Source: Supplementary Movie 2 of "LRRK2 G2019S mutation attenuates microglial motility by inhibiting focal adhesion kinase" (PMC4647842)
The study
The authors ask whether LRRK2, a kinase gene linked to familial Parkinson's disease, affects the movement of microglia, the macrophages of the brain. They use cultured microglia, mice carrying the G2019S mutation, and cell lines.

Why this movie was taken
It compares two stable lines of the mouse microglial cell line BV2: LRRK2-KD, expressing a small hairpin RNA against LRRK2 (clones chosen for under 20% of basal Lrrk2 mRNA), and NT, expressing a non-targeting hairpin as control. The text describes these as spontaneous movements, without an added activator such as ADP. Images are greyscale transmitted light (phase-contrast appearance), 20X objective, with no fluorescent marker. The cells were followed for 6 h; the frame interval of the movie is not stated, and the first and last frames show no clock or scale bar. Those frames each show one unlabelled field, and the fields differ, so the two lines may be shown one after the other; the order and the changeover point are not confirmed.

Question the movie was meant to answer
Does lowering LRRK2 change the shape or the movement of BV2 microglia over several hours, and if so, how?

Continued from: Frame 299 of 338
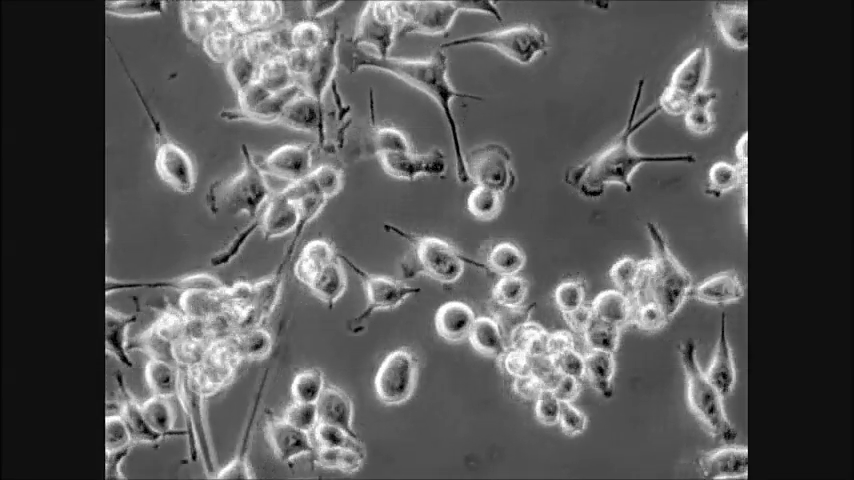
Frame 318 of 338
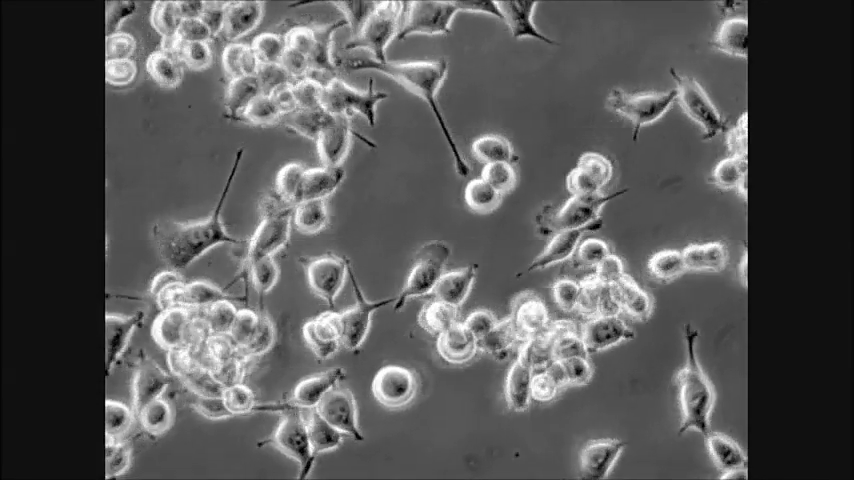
These LRRK2-knockdown cells do eventually release extreme tails, and rounding continues to feed both division and regrouping. The bottom-of-field stalk peeled from its upper attachment, shortened and vanished. The upper-left tailed oval was pulled several cell widths toward its anchor within about two frames, a recoil that implies a tail under strong tension; a round pair now lies there, possibly its daughters.

The branched cell at upper right quickly withdrew its long lateral process while keeping a broad front. The compact column cell slid down another of its processes to its body, then gave way to two smaller bodies, fitting mitosis. The two daughters of the other column cell spread into flat, polarized cells, so division again leads to new fronts. In the right-hand group, the fan-fronted cell itself drew in its fan and rear within a few frames, became a large round cell, separated and then formed a short row, probably by division. A strongly polarized migrator can thus stop and enter mitosis. The smooth oval below center became round but has not divided.

Polarized travel persists: one central cell crawled foot-first to the branched cell, and a flat cell at left advanced behind a broad fan, leaving a new tail. The top-center pair re-compacted and gained a crawling neighbour, so spreading remains reversible.

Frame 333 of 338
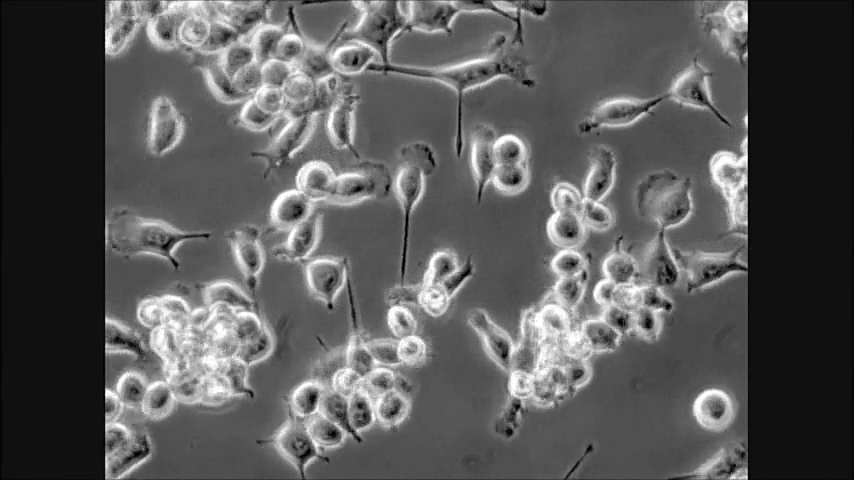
These LRRK2-knockdown cells link mitosis, spreading and polarized crawling. The round cell below center elongated and quickly split, so its earlier rounding was mitotic, and its daughters joined the lower group. The short row at right resolved into two ruffling bodies; one soon pushed out a broad fan, while the other stayed round for several frames before flattening. They are probably the daughters of the earlier fan-fronted cell, and the narrow neck now between them may be a division bridge or a simple contact. Sisters can therefore re-spread at different times, each with its own lamella.

The central flat cell crawled upward behind a widening fan while its rear stayed attached near a neighbour's process. Its tail stretched, then the fan narrowed and the body became oval and almost stopped with the tail still taut, so protrusion can falter before the rear lets go. The flat cell at left instead kept its tail, then lost it within a few frames and stayed spread as it moved away.

A lower-right spindle rounded abruptly but has not divided. Persistent fronts and long tails are conspicuous here, yet attributing them to lost LRRK2 needs more fields and independent clones.

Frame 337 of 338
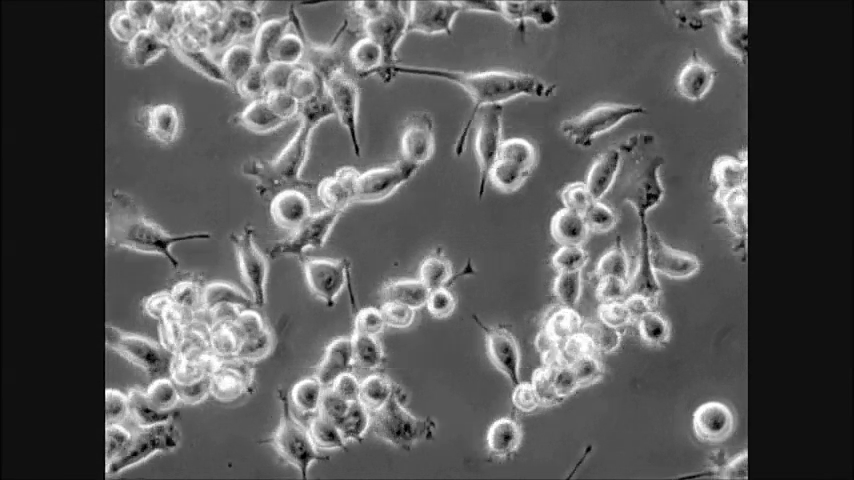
These LRRK2-knockdown cells still fall out of step between front and rear as the sequence ends. The central cell, almost stalled while its tail was taut, sprang forward by over half a round-cell diameter when the tail vanished within one image, then crept on as a compact oval with little fan left. The tail was evidently holding the body back; once its adhesions failed, stored tension and probably actomyosin pulled the rear in, but the weakened protrusion did not turn that jump into sustained travel. Its left-hand neighbour then reached it with a tapering process.

At right, the broad-fanned cell's front climbed upward while the body joined to it below stayed in the group and thinned into a dark stalk. This may be the cell's own rear, or its probable sister still linked by a bridge. Below that group, a flat foot rounded into a separate cell, and an upper-right cell dropped its tail and compacted. A round cell left of center gave way to two small, lumpy bodies, probably daughters. The isolated lower-right round cell remains undivided.

Knockdown cells therefore keep every behaviour seen in the NT controls, but in different measure. They are more often elongated, and over equal numbers of frames they moved farther (median about half a round-cell diameter per 24 frames, against about a third). With one field per line, that supports but does not prove an LRRK2 effect.

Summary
BV2 microglia move by coupling actin-driven protrusion at the front to adhesion release at the rear. In other cells, actomyosin pulls the rear forward; here that is inferred. Times are frame numbers, because the frame interval is not stated.

Titles name the lines: NT-BV2 before frame 26 and LRRK2-KD BV2 before frame 195. In the NT controls (26-168), most cells were round and clustered, while some formed spindles. One cell stretched a tail (64-94) and lost it by 99; another reversed polarity, its tail becoming its front (149-163). A round cell became two daughters still joined by a strand (144-168).

The knockdown cells were already more spread by 195-228, with broad feet and long tails. Several crawled foot-first, while others rounded, divided or stayed put. One drew out a stalk about ten round-cell diameters long (243-299), released by 318. A fan-fronted migrator rounded (298-300) and probably divided. Cells thus cycled between spreading, crawling, rounding and division.

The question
Within this movie, yes, for both shape and movement. Among isolated cells or very small groups, elongated outlines (more than twice as long as wide) made up about 45% in the knockdown and 22% in NT.

Tracked cell bodies moved a median of about half a round-cell diameter per 24 frames in the knockdown, against a third in NT; moves beyond one diameter were 24% against 8%. The gain appeared in flat and compact cells alike, so it is not just more polarized cells, and paths were no straighter. This suggests that LRRK2 normally limits spreading and the rate of movement. In mouse macrophages, losing Lrrk2 raises LPS-induced Rapgef3, an activator of the adhesion GTPase Rap1 [PMC7397110], one possible route.

Limits: one field per line, possible clone and density effects, equal frame intervals assumed, and more tracks lost in the knockdown.

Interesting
First, front and rear are often out of step. Knockdown bodies advanced several cell widths while their rears stayed fixed (256, 299), suggesting that protrusion increases more than adhesion turnover. I am confident of the mismatch, but not of its link to LRRK2, since NT cells did this too (64-94, 160-168). Paxillin and F-actin imaging, with hairpin-resistant LRRK2 rescue, would test it.

Second, tail loss often preceded rounding rather than sustained travel. One cell sprang forward as its taut tail failed, then compacted (333-337); a column cell that lost its tail divided instead (277-289). Recoil and mitotic rounding thus look alike at first. A myosin II inhibitor, traction-force imaging and a histone marker would separate them.

Third, division may feed movement: daughters spread and polarized in NT (146-168) and knockdown (289-318, 316-333). Post-mitotic spreading could seed new fronts. Tracking lineages with nuclear and midbody markers in both lines would show whether daughters migrate more than undivided cells.

